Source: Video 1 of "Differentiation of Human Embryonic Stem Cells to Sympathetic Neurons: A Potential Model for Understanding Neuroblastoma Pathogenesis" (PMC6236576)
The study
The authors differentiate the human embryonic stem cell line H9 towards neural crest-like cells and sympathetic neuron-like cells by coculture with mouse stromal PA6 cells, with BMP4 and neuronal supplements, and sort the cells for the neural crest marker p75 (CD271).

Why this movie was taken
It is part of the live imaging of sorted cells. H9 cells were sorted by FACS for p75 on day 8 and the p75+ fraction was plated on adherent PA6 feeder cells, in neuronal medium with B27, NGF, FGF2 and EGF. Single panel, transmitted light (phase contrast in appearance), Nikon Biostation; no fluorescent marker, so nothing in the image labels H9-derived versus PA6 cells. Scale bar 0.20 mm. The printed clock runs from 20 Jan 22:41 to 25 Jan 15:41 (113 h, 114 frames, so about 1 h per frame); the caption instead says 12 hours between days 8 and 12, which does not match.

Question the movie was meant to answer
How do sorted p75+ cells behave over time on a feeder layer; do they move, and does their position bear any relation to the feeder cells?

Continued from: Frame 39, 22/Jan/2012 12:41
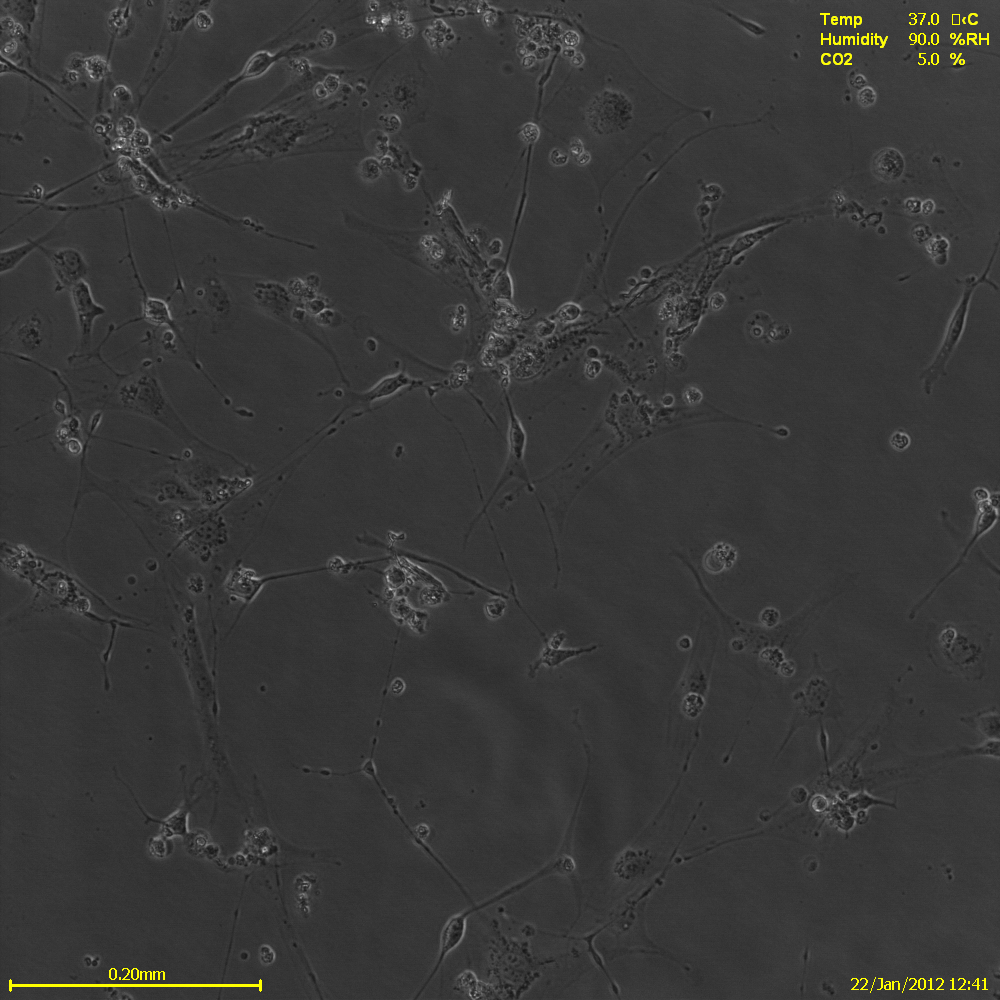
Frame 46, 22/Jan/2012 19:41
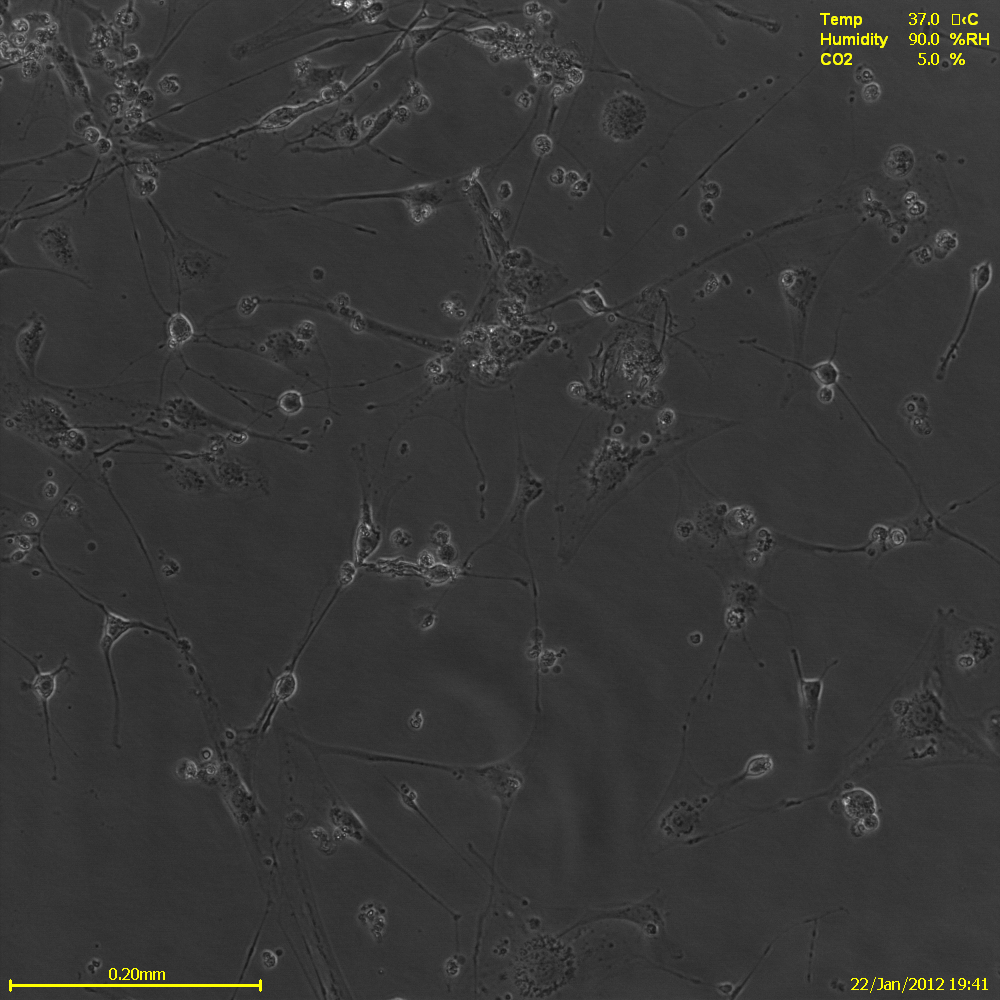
The best candidate for guided migration has reversed. The spindle cell that had approached the central group backs away about 75 µm by 16:41 and leaves the strand in place behind it, so that strand was neither a simple tether nor a track that sets direction. By 18:41 the cell is a smooth, refractile sphere, consistent with mitotic rounding or temporary detachment; no division is visible yet.

Its multipolar neighbour keeps its body within about 35 µm while holding thin, branching processes, and the body becomes compact and refractile. This is the most neuron-like shape so far, though unproven without a marker.

Migration continues elsewhere. At right, a cell body advances about 100 µm between 17:41 and 19:41, trailing a long thin process. Below the centre, another cell covers a similar distance over 3 h to join the refractile cluster, whose cells then string out sideways, probably under traction. Elongated cells at upper left align into a longer chain, suggesting cell–cell adhesion as much as any feeder preference.

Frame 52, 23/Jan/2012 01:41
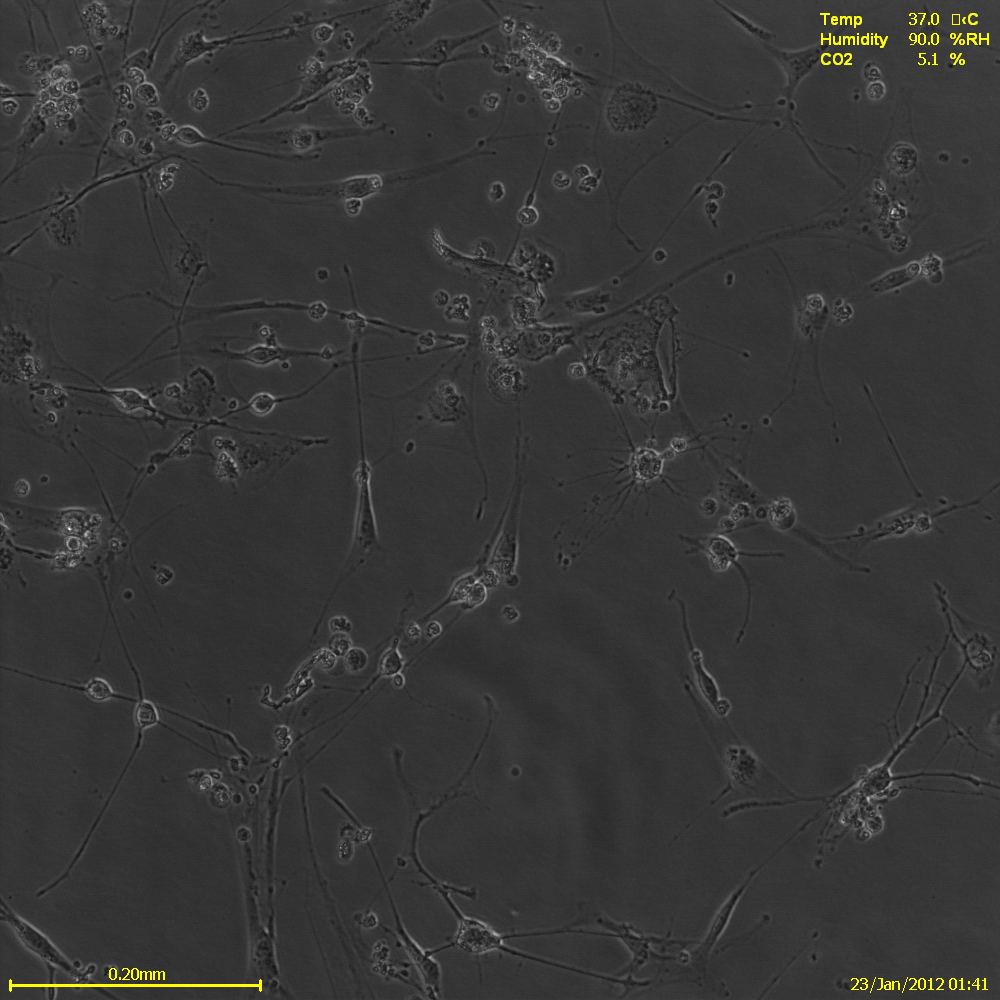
Motile cells reverse direction repeatedly, so long processes do not mean a cell has settled. Left of the centre, a spindle cell climbs about 80 µm by 22:41, drawing a straight link to its lower neighbour out to roughly 240 µm. The link then thins and the cell goes back almost to its starting level by 01:41, now trailing a process upward; lost or relaxed traction could explain the turn.

My neuron-like candidate also shifts by 20:41, and its multipolar shape is gone by 01:41, so that form was temporary. The nearby sphere remains one cell with two thin processes, favouring temporary rounding over mitosis.

The broad cell below the upper spread cell pulls in its margins as concave arcs at 23:41 and by 00:41 is a sphere, with radiating, probable retraction fibres marking its former footprint. Mitosis, detachment, temporary contraction or early death remain possible. If it is PA6, a feeder has withdrawn its surface.

At lower left, two process-bearing cells draw together and barely move after 22:41, while one tail reaches about 165 µm. They are settling near each other, without an obvious broad feeder beneath.

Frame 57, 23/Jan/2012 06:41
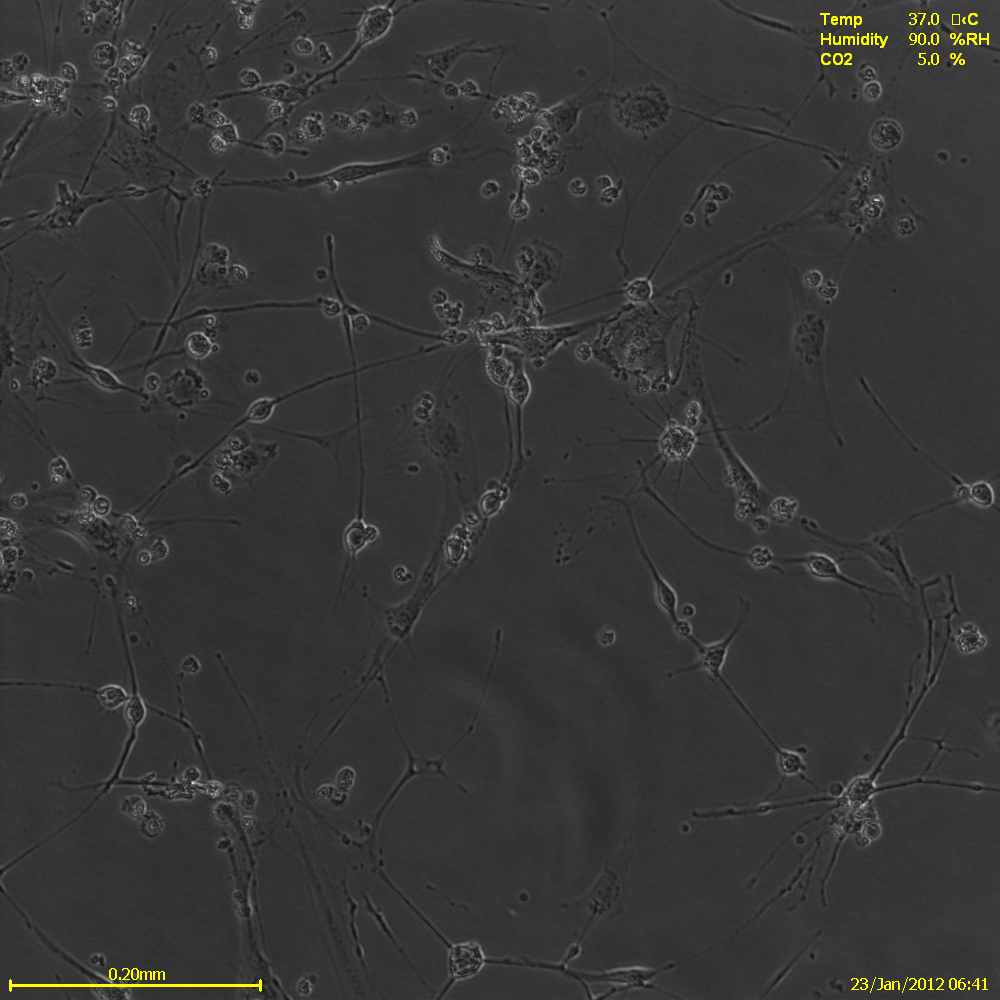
The cells are both travelling and holding processes in place. Left of the centre, a bipolar cell, probably the former sphere, moves its body less than about 10 µm in 5 h while its process to the central group straightens. It is under tension and well anchored, though not provably a neuron.

Below the central group, a wedge-shaped cell becomes compact and probably climbs about 130 µm along an existing thin process to join it. The chain beneath splits between 03:41 and 04:41, and the refractile cluster then shifts about 100 µm as a line toward the lower-left pair, probably pulled passively.

The rounded former broad cell stays single, spiky and unspread, making mitosis unlikely and detachment or early death likelier. At right, a flat cell with one visible granular centre gives way within an hour, by 02:41, to two refractile bodies pressed together. By 03:41 they are about 65 µm apart and still joined by a thin process, so three cells now stand where there were two. This is a good division candidate, although a hidden second cell could explain it.

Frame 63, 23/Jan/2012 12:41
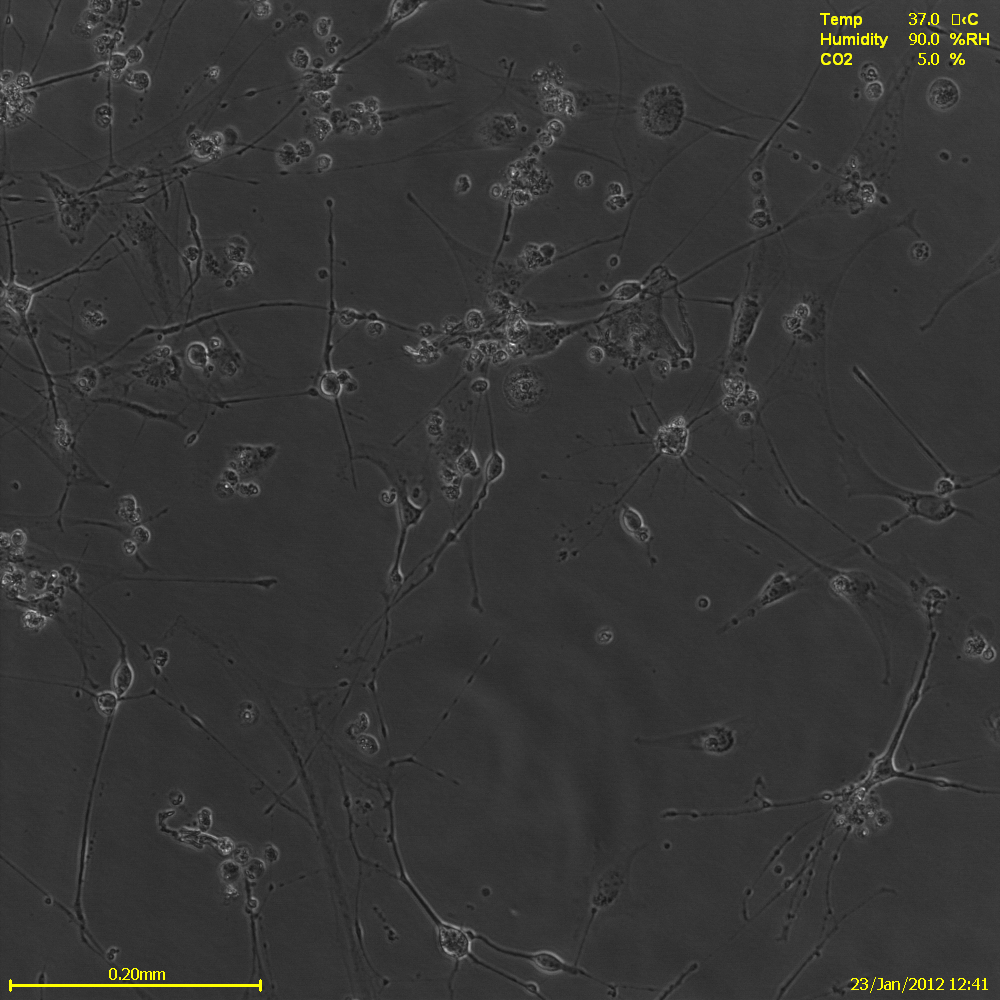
Cells keep using existing processes as routes for their bodies, while anchorages come undone. Left of the centre, a compact cell climbs about 125 µm up its own long vertical process, slowly at first and faster after 10:41. The process already spanned the route and now trails behind the body, as in neuronal-type translocation, though a crest-like migratory cell could do this too. The bipolar cell beside it is no longer at its post, so its anchorage lasted only hours.

At right, the chain between spindle, wedge and lower cell falls apart, and the bodies, if tracked correctly, head in different directions. The lower-left pair stays within about 20 µm while its tail releases the refractile cluster.

The upper spread cell keeps its compact neighbours, but membership turns over: the pair below the central group breaks up, and a granular disc appears there, either spreading or dying. The spiky round cell still neither divides nor re-spreads, further weakening mitosis.

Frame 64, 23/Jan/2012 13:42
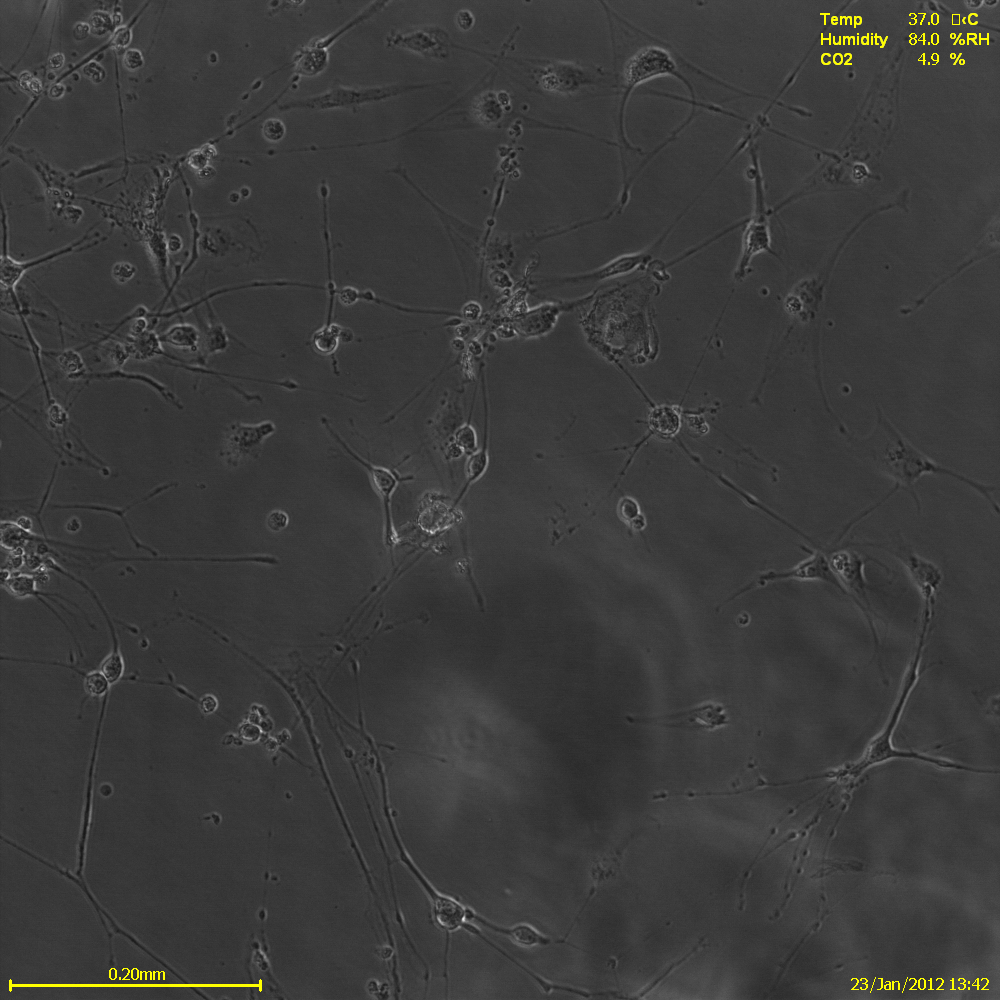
The culture has probably just been disturbed by fluid flow, perhaps a medium change, which separates anchored cells from loose ones. Many rounded cells and granular fragments leave the upper groups at once, and the refractile cluster at lower left is gone from its place. Chamber humidity falls from 90 to 84%, fitting an opened chamber. The widespread loss supports the first note's view that many rounded cells were weakly attached. Some of the crowding around the upper spread cell was therefore probably loose material, not feeder preference.

The process-bearing cells largely hold. The lower-left pair and the tripod-shaped cell at lower right keep their arms once a field-wide shift of about 20 µm is discounted. The spiky round cell also stays, so it was not detached.

Migration continues: the climbing cell left of centre gains roughly 20 µm, though its trailing process disappears by retraction or shear. At right, the granular spindle cell advances about 40 µm to meet its neighbour.

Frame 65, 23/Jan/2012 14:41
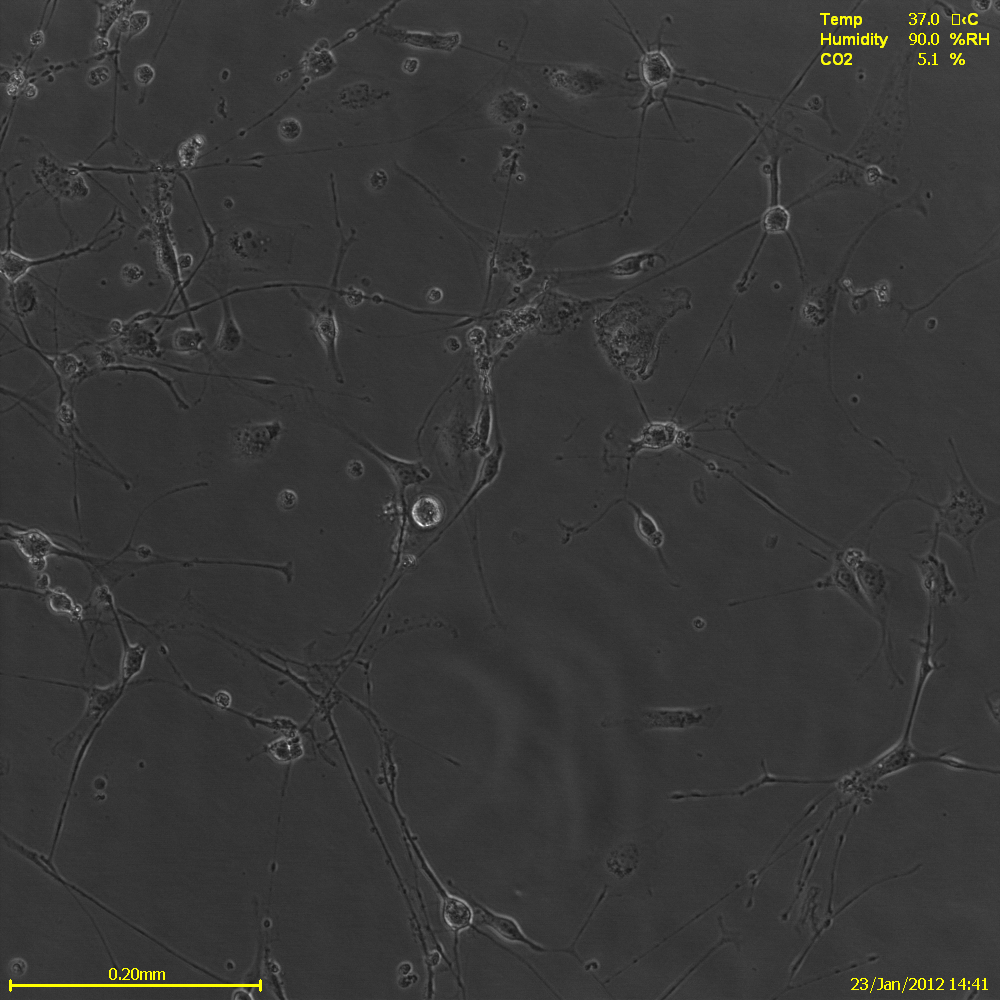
The process-bearing cells come through the disturbance able to re-spread and rebuild processes within an hour, while humidity returns to 90%, fitting a re-closed chamber. The spiky round cell right of the centre elongates while keeping its radiating processes, about 14 h after it rounded. It is therefore probably alive, and fresh medium or shear may have prompted the change. Below it, a rounded cell becomes bipolar, with a forked process about 65 µm long and a short tail. Faint fragments already lay where the fork now ends, so it may have reoccupied an old path or thickened a surviving process rather than grown it all anew. The climbing cell left of centre slows, becomes a spindle and puts out a new tail, while both members of the lower-left pair elongate and flatten.

Other cells contract instead: the arched upper-right cell becomes a compact body with straight, radiating processes, presumably under tension.

A smooth, refractile sphere now sits below the central group among granular debris, where a blebbing body lay an hour earlier and nothing like it lay before the disturbance. It is probably a loose cell carried there by the flow, although local rounding or early death cannot be excluded.

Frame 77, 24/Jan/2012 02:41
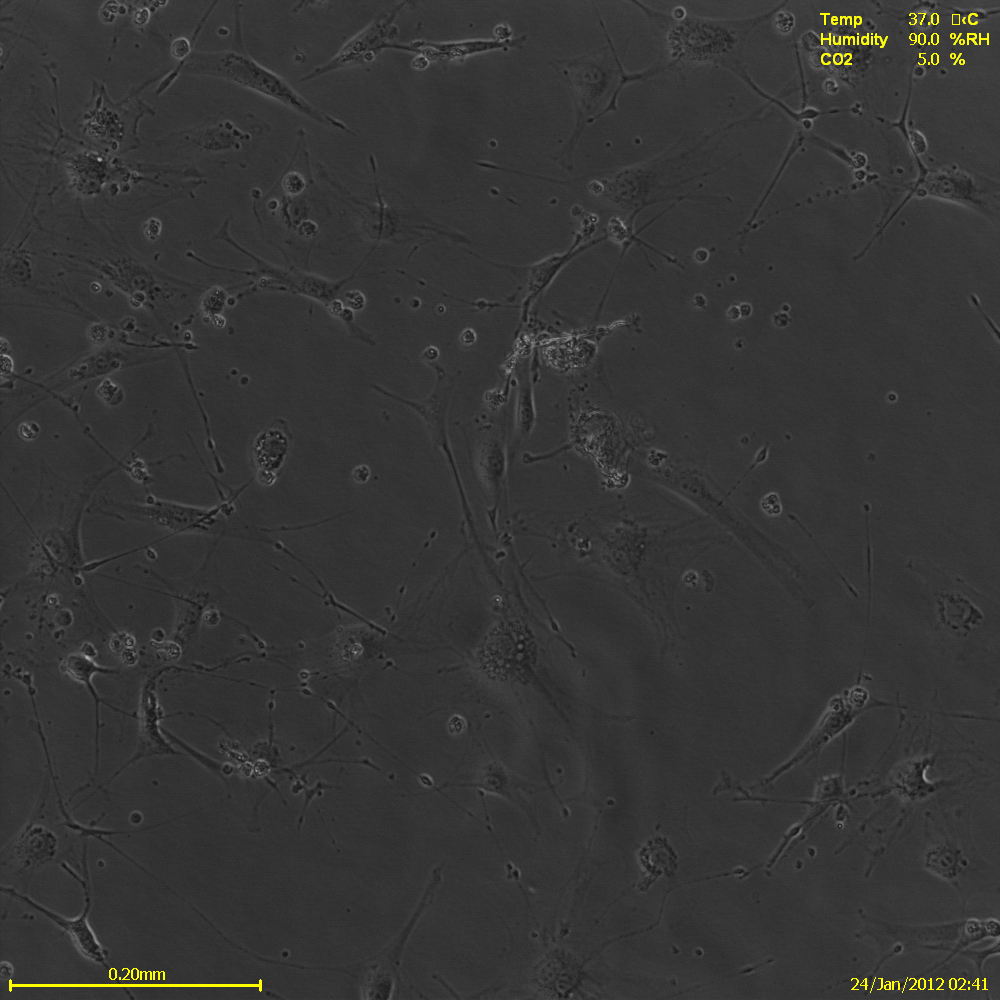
The spiky round cell re-spreads as a single cell, so neither division nor death explains its rounding. It is broadening by 15:41 and flat and granular by 16:41, about 15 h after it rounded. In other cells, losing part of their adhesion triggers actomyosin-driven rounding on retraction fibres without mitosis (PMC10165398), which fits. Its broad, thin shape makes it a probable PA6 cell.

The sphere below the central group also spreads singly, by another route. It drifts without fibres, grows a halo of fine processes between 18:41 and 20:41 after shifting about 65 µm, and is flat by 22:41. Processes growing from a bare sphere suggest a loose cell attaching by new filopodia. The spread cell is packed with vesicles; these could be lipid, since PA6 cells are preadipocytic (PMC6459969), or ingested debris or stress vacuoles.

The compact upper-right cell holds its processes until 23:41 and is flat by 01:41, so its contraction was reversible too. The upper spread cell instead shrinks into a refractile mass about 80 µm lower, probably degenerating, so the possible feeder that compact cells had gathered around is lost.

The long strands and lower-left pair have gone, and beaded remnants are common. Broad cells occupy more areas, without stable feeder preference.

